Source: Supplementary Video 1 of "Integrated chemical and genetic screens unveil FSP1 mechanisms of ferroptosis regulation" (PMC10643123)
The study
Ferroptosis is a form of cell death marked by iron-dependent lipid peroxidation. GPX4 is a key protein that guards against it, and FSP1, a quinone reductase, is a backup. The authors use FSP1 mutants, mutagenesis screens and a small-molecule screen to study how FSP1 works and how compounds act on it.

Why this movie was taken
It is part of testing viFSP1, a compound from the screen, on cells carrying FSP1 from different species. Filmed are Pfa1 cells (immortalised mouse embryonic fibroblasts) lacking Gpx4 and stably expressing wild-type human FSP1. One image was recorded, then viFSP1 was added (final 10 µM) and recording continued at 37 °C and 5% CO2. Companion movies use the ferroptosis inhibitor liproxstatin-1 or FSP1 from other species. Single greyscale panel from a Nanolive 3D Cell Explorer; no fluorescent marker is mentioned, so the contrast is probably label-free (refractive index). One image every 5 min; printed clock 00:00 to 06:30 (h:min). A scale bar is drawn but its length is not stated.

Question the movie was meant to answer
Does the appearance of these cells change after viFSP1 is added, and if so, how and when?

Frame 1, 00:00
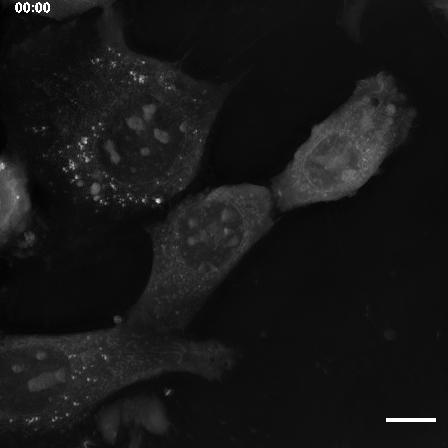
These fibroblasts are alive on a single line of defence. Without Gpx4 they cannot reduce phospholipid hydroperoxides to harmless alcohols, so iron could turn those peroxides into radicals that spread oxidation through the membranes. From other work, human FSP1 blocks that chain by using NAD(P)H to reduce ubiquinone and vitamin K at membranes, and the reduced quinones quench lipid radicals. Adding viFSP1 should test whether survival depends on this activity; if it does, peroxidation should eventually make the plasma membrane leaky, with swelling and rupture.

This image is the pre-drug baseline, and the cells look intact. Most are spread and adherent, with tapered extensions and a ruffled edge on the upper right cell. Their nuclei have clear outlines and compact nucleoli, which stand out because, in what is probably refractive-index contrast, dense protein and RNA appear strong. The cytoplasm is finely textured, and no balloon-like blebs are visible. The large flat cell and the lower one carry clusters of dense granules around the nucleus, probably lipid droplets or lysosomes. The cells already differ: the upper right cell is denser and more compact, and one at the left edge is rounder, perhaps thicker or less spread, so neither trait alone can be read as a drug effect.

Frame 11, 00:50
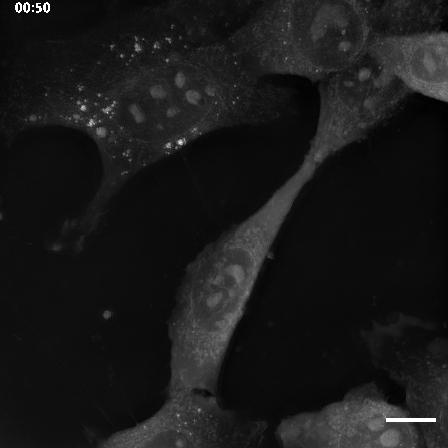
Fifty minutes in, with viFSP1 added after the first image, the fibroblasts still behave as living, migrating cells. Nuclei and nucleoli stay sharply outlined, and no cell swells or loses its contents. The compact upper right cell had small blebs at 00:10, but its surface was largely smooth by 00:15. Pulling them back requires a working actomyosin cortex and an intact membrane, so this was not terminal ballooning.

That cell then flattened and lost contrast, while it and its neighbour moved apart, drawing their junction into a thin strand. Their nucleoli became fewer and larger-looking. They may be recent daughters re-spreading with a remnant intercellular bridge, though two migrating cells held by adhesion would look similar. Meanwhile the large granular cell remodelled its edges, leaving a trailing process, and other cells crawled into view.

If FSP1 is already inhibited, remaining reduced quinones and vitamin E probably delay damage until lipid peroxides accumulate.

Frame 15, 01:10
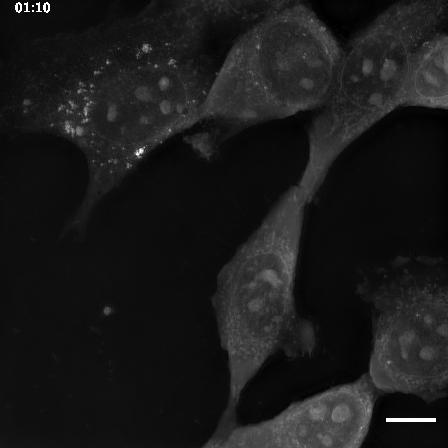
Seventy minutes in, the fibroblasts are still rebuilding adhesions and polarity, which takes ATP, actin assembly and myosin pulling. The spindle-shaped cell pulls in its broad lower end, leaving a narrow tail on its neighbour, and from 00:55 pushes a new lobe from its flank. By 01:05 the lobe has a thin, spiky margin, so it is more likely an actin-driven lamellipodium than a smooth, pressure-driven ferroptotic bleb. The cell shortens and shifts toward that side, consistent with tail release and repolarisation.

Its upper end becomes blunt and appears to lie against the upper cell's separate process. This favours adhesion between two cells over my earlier idea of a remnant cytoplasmic bridge.

The large-nucleus cell moves toward the granular cell, thickens, and puts out a ruffle, while the granular cell's granules gather more on one side of its nucleus, probably by microtubule transport. Nuclei and nucleoli stay sharp, and no cell balloons or empties. Any lipid peroxidation under way has not yet visibly compromised motility or membrane integrity.

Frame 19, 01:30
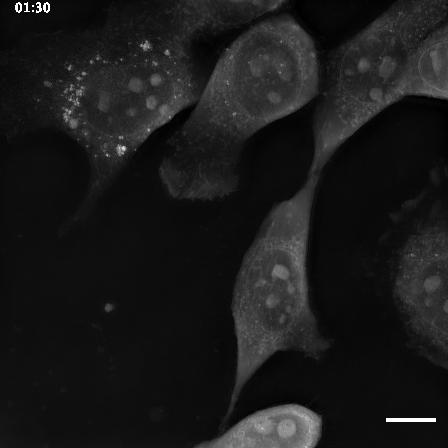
The fibroblasts are still generating force and breaking contacts, with no sign yet of membrane failure. The dense lower cell and the cell at the right edge pull apart: as the right cell crawls away behind a ruffling front, their junction draws out into a tapering strand through 01:25. By 01:30 it has let go, and the lower cell has sprung back into a blunt, denser end. Such a quick recoil suggests stored actomyosin tension, and the extra density fits a cell thickening as it shortens. Swelling would more likely dilute the cytoplasm, and its nucleoli stay sharp.

The large-nucleus cell's ruffle grows from about 01:15 into a broad, organelle-poor lamellipodium with a spiky margin, entering open space while its opposite end rounds, so the cell has polarised. The spindle cell's lobe persists as a tapered protrusion, supporting actin-driven extension over ferroptotic blebbing.

At 90 minutes, ATP supply and membrane integrity must still be adequate; FSP1 inhibition, if complete, has no visible lethal consequence yet.

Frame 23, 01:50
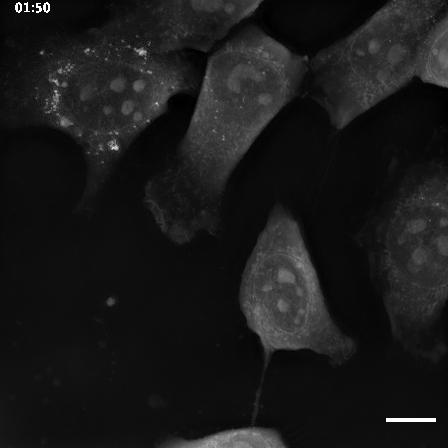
The fibroblasts are completing a second separation, and how it breaks supports adhesion over a cytoplasmic bridge. The junction between the spindle cell and its upper neighbour splits into fine parallel strands by 01:40. By 01:45 the cell bodies are apart, leaving only faint threads, probably retraction fibres pulled from adhesion sites. The spindle cell then shortens into a denser, pointed body while its lower tail thins but holds. Released cortical tension, with the same volume gathered into a thicker cell, explains this better than swelling, and its nuclear rim and nucleoli remain sharp.

The large-nucleus cell moves its lamellipodium farther into open space, and its granular cytoplasm extends in behind, with a folded ruffle at the front by 01:50. Two of its nucleoli now look like one arc, from either fusion or nuclear rotation. The granular cell retracts its trailing process.

Coordinated motility continues, so viFSP1 has still produced no visible membrane failure.

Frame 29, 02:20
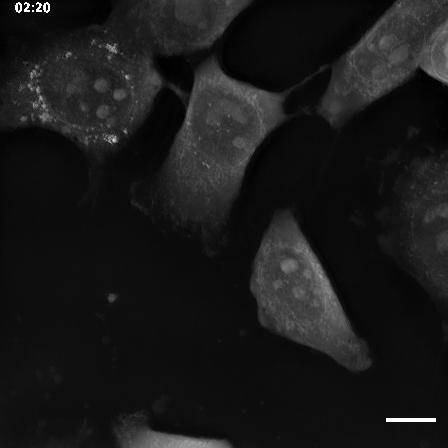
The fibroblasts are turning adhesion release into net movement, so front protrusion and rear contraction are still coupled at 140 minutes. The spindle cell's tail thins through 02:00 and is gone by 02:05, as the neighbour it was anchored to crawls away. Freed there, the cell smooths its former tail side and elongates along the flank lobe, which now forms one blunt end of a tapered body. This completes the repolarisation suspected earlier.

The large-nucleus cell shifts its nucleus toward the lamellipodium while granular cytoplasm fills in behind the front, as expected when actomyosin and microtubules pull the cell body forward. Its rear still grips both neighbours, so those contacts draw out into strands, toward the upper right cell from about 02:05 and toward the granular cell by 02:15. Its nucleolar arc keeps its position relative to the separate nucleolus, favouring fusion or close contact over rotation.

No cell balloons or loses its contents, so any FSP1 inhibition remains visibly sublethal.

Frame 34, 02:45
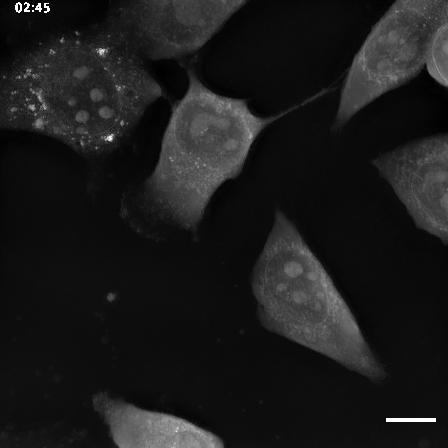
The large-nucleus fibroblast stops advancing, as contraction now outweighs protrusion. Its broad front narrows, leaving a thin, organelle-poor veil on one side, while the cell body shortens and gains contrast. Its nucleus rounds up nearer the rear contacts, undoing the forward shift I described at 02:20. Small granules collect on the front side of the nucleus from 02:35, probably endosomes, lysosomes or lipid droplets. Its nucleolar arc is now nearly continuous, supporting fusion.

The right-edge cell also draws in its flat, ragged margin, ending denser with a sharp corner by 02:45. Lost adhesion or raised myosin tension would explain both retractions; early membrane stress is possible, but the response is not shared. The spindle cell elongates and sharpens both ends, reabsorbing slight surface bumps seen at 02:25. The upper right cell pulls away until a single long strand remains, and the granular cell's granules disperse.

Nuclei and nucleoli stay defined without ballooning, so retraction alone is not evidence of ferroptosis.

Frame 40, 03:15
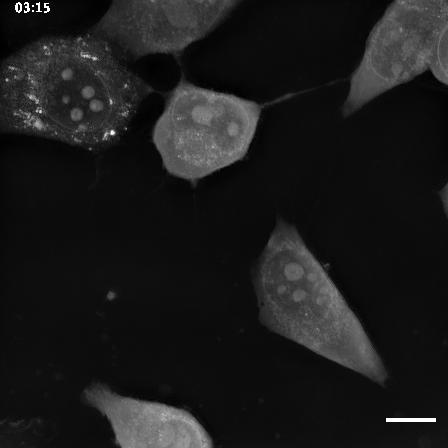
The large-nucleus fibroblast gives up its front entirely and rounds up, so contraction now clearly beats substrate adhesion. Its lamellipodium collapses mostly between 02:50 and 03:00. By 03:15 the body is compact and dense, with short spikes and a faint retraction fibre on its former leading side, while strands still tie it to its neighbours. The higher contrast suggests the same contents gathered into a thicker cell, not osmotic swelling. Its granules crowd beside the nucleus, which seems to curve around them, probably because organelles are drawn toward the centrosome as the cell shortens. Ferroptotic cells can round before ballooning, so this may be early stress, but failed migration or approaching mitosis could look similar; the persistent nuclear rim and nucleoli mean mitosis is not far along.

The spindle cell stays spread, and a small bleb on its lower flank at 03:10 is gone by 03:15, so its cortex probably still recovers. The right-edge cell rounds its margin and almost leaves view, its fate unknown. No visible cell has ruptured.

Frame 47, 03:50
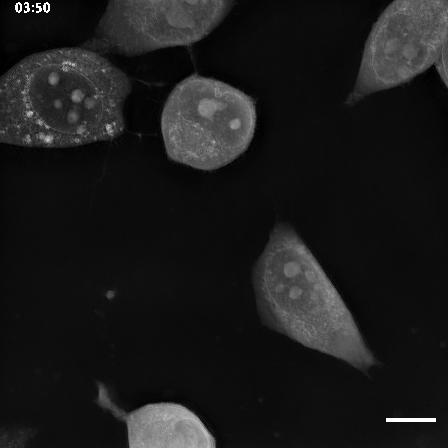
Contraction and loss of adhesion are now spreading through the fibroblasts, which updates my 02:45 view that retraction was not shared. The large-nucleus cell loses its strand to the upper right cell and its lower spike by 03:25, then pulls away from the granular cell as it becomes nearly spherical. Only a thin tether to the cell above and faint retraction fibres remain. The granular cell's freed edge becomes concave between its remaining attachments, as expected of a margin under actomyosin tension.

The lower cell rounds and gains density while its broad extension thins to a narrow tail, mostly after 03:30. The upper right cell also becomes more oval, whereas the spindle cell only shortens slightly at its lower tip.

A shared retraction fits early lipid-peroxidation stress better than one cell's failed migration, but without an untreated comparison it is not proof. Nuclear rims and nucleoli persist, and no cell balloons or empties, so membranes probably still hold.

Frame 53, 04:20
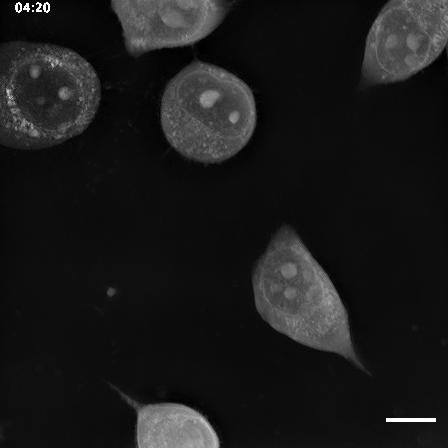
Loss of adhesion has now reached nearly every fibroblast in view, while the round cell, first to let go, is already starting to take up water. The granular cell drops its lower contact by about 04:00, hangs briefly from one pointed attachment, then lets go between 04:05 and 04:10. Its concave edge springs convex, and the cell draws away from its neighbour, leaving faint retraction fibres. The upper cell pulls in its broad left foot, the upper right cell shortens its tapered tip, and the spindle and lower cells thin their ends into tails. This near-collective timing strengthens the case for shared stress, probably peroxidation reaching membranes and adhesions, though this movie has no untreated control.

The round cell pales by about a fifth while its outline widens by about 7% in area, as its cytoplasm turns from a network into dispersed grains. Dilution by incoming water is the likeliest reading, since the spindle and upper cells gain density as they shorten over the same half hour. Inside the granular cell, granules crowd around the nucleus, leaving a smooth, organelle-poor outer zone by 04:20; early water entry is possible there too, but central organelle collapse could look the same. Both nuclear rims persist, and no cell has ruptured.

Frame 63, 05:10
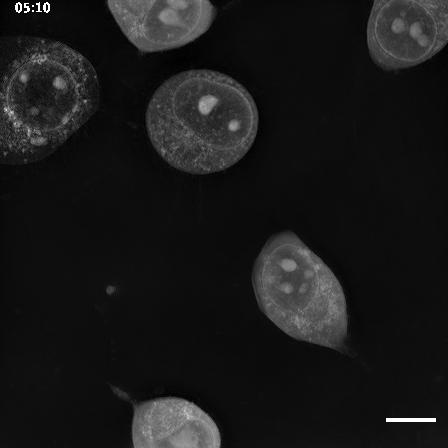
The round cell's water uptake is now plain, and the granular cell appears to go further, becoming the first to leak. The round cell loses its last tether by 04:35. Between 04:20 and 05:10 its outline widens by about a fifth in area while its cytoplasm pales and its nuclear rim clears. Re-spreading is unlikely, since its margin stays smooth, without ruffles or lamellipodia. The paling matches the dilution expected of a sphere growing that much, so the cell is probably still holding its contents. In other ferroptotic fibroblasts, calcium enters and small pores let water follow before the membrane finally gives way (PMC8167089); something similar is probably happening here.

The granular cell changes abruptly between 04:35 and 04:40. By 05:10 its outer cytoplasm has lost more than half its contrast and its nucleoplasm has paled strongly, yet its visible outline grew by only about an eighth to a sixth. Dilution alone seems too small, so soluble protein is probably escaping, although part of this cell is out of view. It briefly draws out a point toward the round cell at 04:45, perhaps a residual adhesion, which then relaxes into a blunt corner.

The upper right cell bulges at its tip at 04:35, rounds off by 04:45 and then pales, while the spindle cell's tail fades to a thread. The spindle and lower cells remain dense, so progression is uneven. No cell has burst.

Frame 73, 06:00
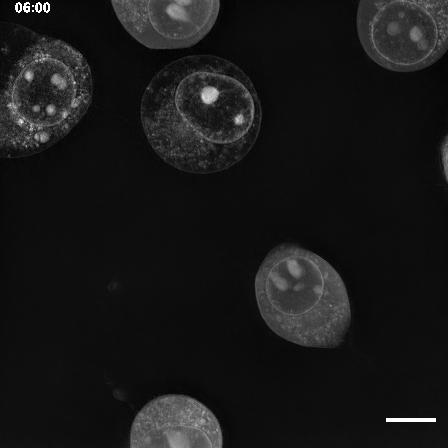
The round cell now passes from swelling to leaking, about an hour after the granular cell seems to have done so. Until 05:40 its outline widens by roughly another fifth in area, fastest around 05:20 to 05:30, and its paling is no more than that dilution would give. Then growth stops, yet its peripheral cytoplasm loses about half its remaining contrast by 06:00, leaving a thin outline, a sharp nuclear rim and dense nucleoli. Fading without growth means material is leaving, probably soluble protein crossing a permeabilised membrane that still holds its shape. In other ferroptotic fibroblasts and macrophages, NINJ1 drives protein release after swelling (PMC10987646); whether it acts here is unknown. The granular cell's nucleus shrinks by about a tenth in diameter, as might follow once the cell no longer retains its solutes.

The spindle cell shows the step before swelling. It blebs at 05:20, smooths by 05:25, then bulges at several sites by 05:35. By 05:40 these have merged into a smoother oval that then widens slightly and pales, suggesting that pressure has overcome its cortex. The upper, upper right and lower cells round and pale too, and the lower cell, still densest of these, sheds its tail by 06:00.

This staggered sequence fits ferroptosis after FSP1 inhibition, though oncotic death by another route could look alike.

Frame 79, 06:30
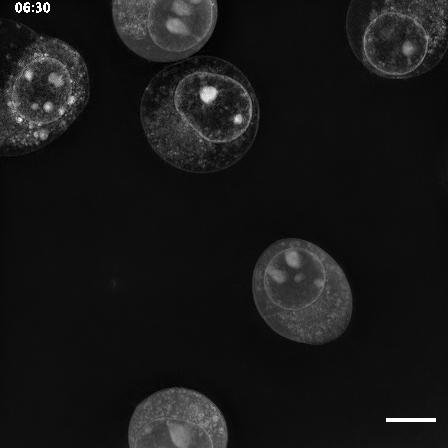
The upper right fibroblast now appears to go through the transition from swelling to leakage. It widens and pales gradually until 06:15, then loses about a quarter of its contrast by 06:30 with no further growth in its visible outline, exposing a sharp nuclear rim and leaving one nucleolus prominent. Dilution cannot explain fading without growth, so soluble protein is probably escaping through a permeabilised membrane.

The round cell, already leaky, keeps the same contrast and narrows by only about 1% in diameter. That supports leakage: once membranes no longer hold back solutes, little osmotic force remains to swell them. The granular cell's nucleus shrinks slightly more. The spindle cell is still swelling and still seems sealed. Its area grows by about 7% and its contrast drops by about a tenth, which dilution alone would give, while its pointed end rounds off and its nucleus enlarges slightly. The lower cell also pales and widens.

After viFSP1, these cells thus migrated for over two hours, retracted, began to swell one by one from about 03:45, and began to leak one by one from about 04:40. This delayed, staggered course fits ferroptosis. In the companion movie with liproxstatin-1, cells stay spread and divide through 06:30, which supports that reading.

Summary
Without Gpx4, these fibroblasts cannot efficiently detoxify phospholipid hydroperoxides. From other work, human FSP1 compensates by regenerating radical-trapping quinones at membranes (PMC10338336). viFSP1 should remove that backup, letting iron-driven peroxidation spread until membranes fail.

The movie shows the cellular outcome, not the chemistry. For over two hours the cells kept working: they extended lamellipodia, pulled junctions apart and repolarised. From about 02:45 contraction began to outweigh adhesion. The large-nucleus cell lost its front by 03:15, and by 04:20 nearly every visible cell had retracted or rounded. Swelling then came one cell at a time. The large-nucleus cell, now round, widened and paled from about 03:45, and until 05:40 its contrast fell about as its growth would dilute it after 04:20. It then stopped growing but kept fading, which suggests protein leakage. The granular cell had probably leaked earlier, with an abrupt loss of contrast at 04:40. The spindle cell blebbed at 05:20 and again at 05:35, became a smooth oval by 05:40, and was still swelling with its contents held at 06:30. The upper right cell appeared to leak between 06:15 and 06:30, while the upper and lower cells were rounded and paler but had not emptied.

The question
Yes, appearance changes profoundly after viFSP1, and this movie shows that clearly. The cells pass from spread and motile (01:30), through early retraction (02:45) and widespread rounding with the first swelling (04:20), to swollen or apparently emptied (06:30). The delay fits exhaustion of remaining antioxidants followed by peroxide build-up, but that is inference.

The movie alone answers only partly why this happens, since nothing here reports lipid peroxidation, dye entry or FSP1 activity. The companion movies help. With liproxstatin-1, cells carrying human or mouse FSP1 stay spread to 06:30, and the human-FSP1 cells divide under the same imaging and compound, so light exposure or general toxicity is an unlikely cause. Without it, cells carrying mouse, rat or chicken FSP1 also round and swell, the chicken ones later, so the effect is not limited to the human enzyme. Each experiment was done once, the liproxstatin-1 culture with human FSP1 is more crowded, and there is no vehicle control. Proof that viFSP1 acts through FSP1 would need a resistant FSP1 mutant.

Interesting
Adhesion failed before swelling. The round cell lost its front by about 03:00, some 45 minutes before it began to pale, and the spindle cell shortened from about 03:50 but swelled only after 05:40. Peroxidation or calcium entry might disturb integrins or activate myosin early. The order is clear; the cause is a guess. Imaging paxillin, calcium and C11-BODIPY together, with liproxstatin-1 added at successive times, would test it and locate the point of no return.

Some of the round cell's nucleoli (01:30) joined into an arc (02:45), which condensed into one compact body beside a separate smaller one (04:20), before the cell appeared to leak. This could be nucleolar stress or ordinary fusion. I am moderately sure of the coalescence and unsure of its link to death. Tagged NPM1 and fibrillarin, with and without liproxstatin-1, would help.

Apparently emptied cells kept a smooth outline and nuclear rim, did not swell further, and in the granular cell the nucleus shrank. Proteins may escape through limited lesions while the membrane stays largely in place. In other ferroptotic fibroblasts and macrophages, NINJ1 is needed for this release but not for swelling (PMC10987646). I am fairly confident of the loss of contents, less so of the route. Propidium iodide, graded-size dextrans and LDH release would test it, and NINJ1 knockout should leave the swelling but delay the fading.

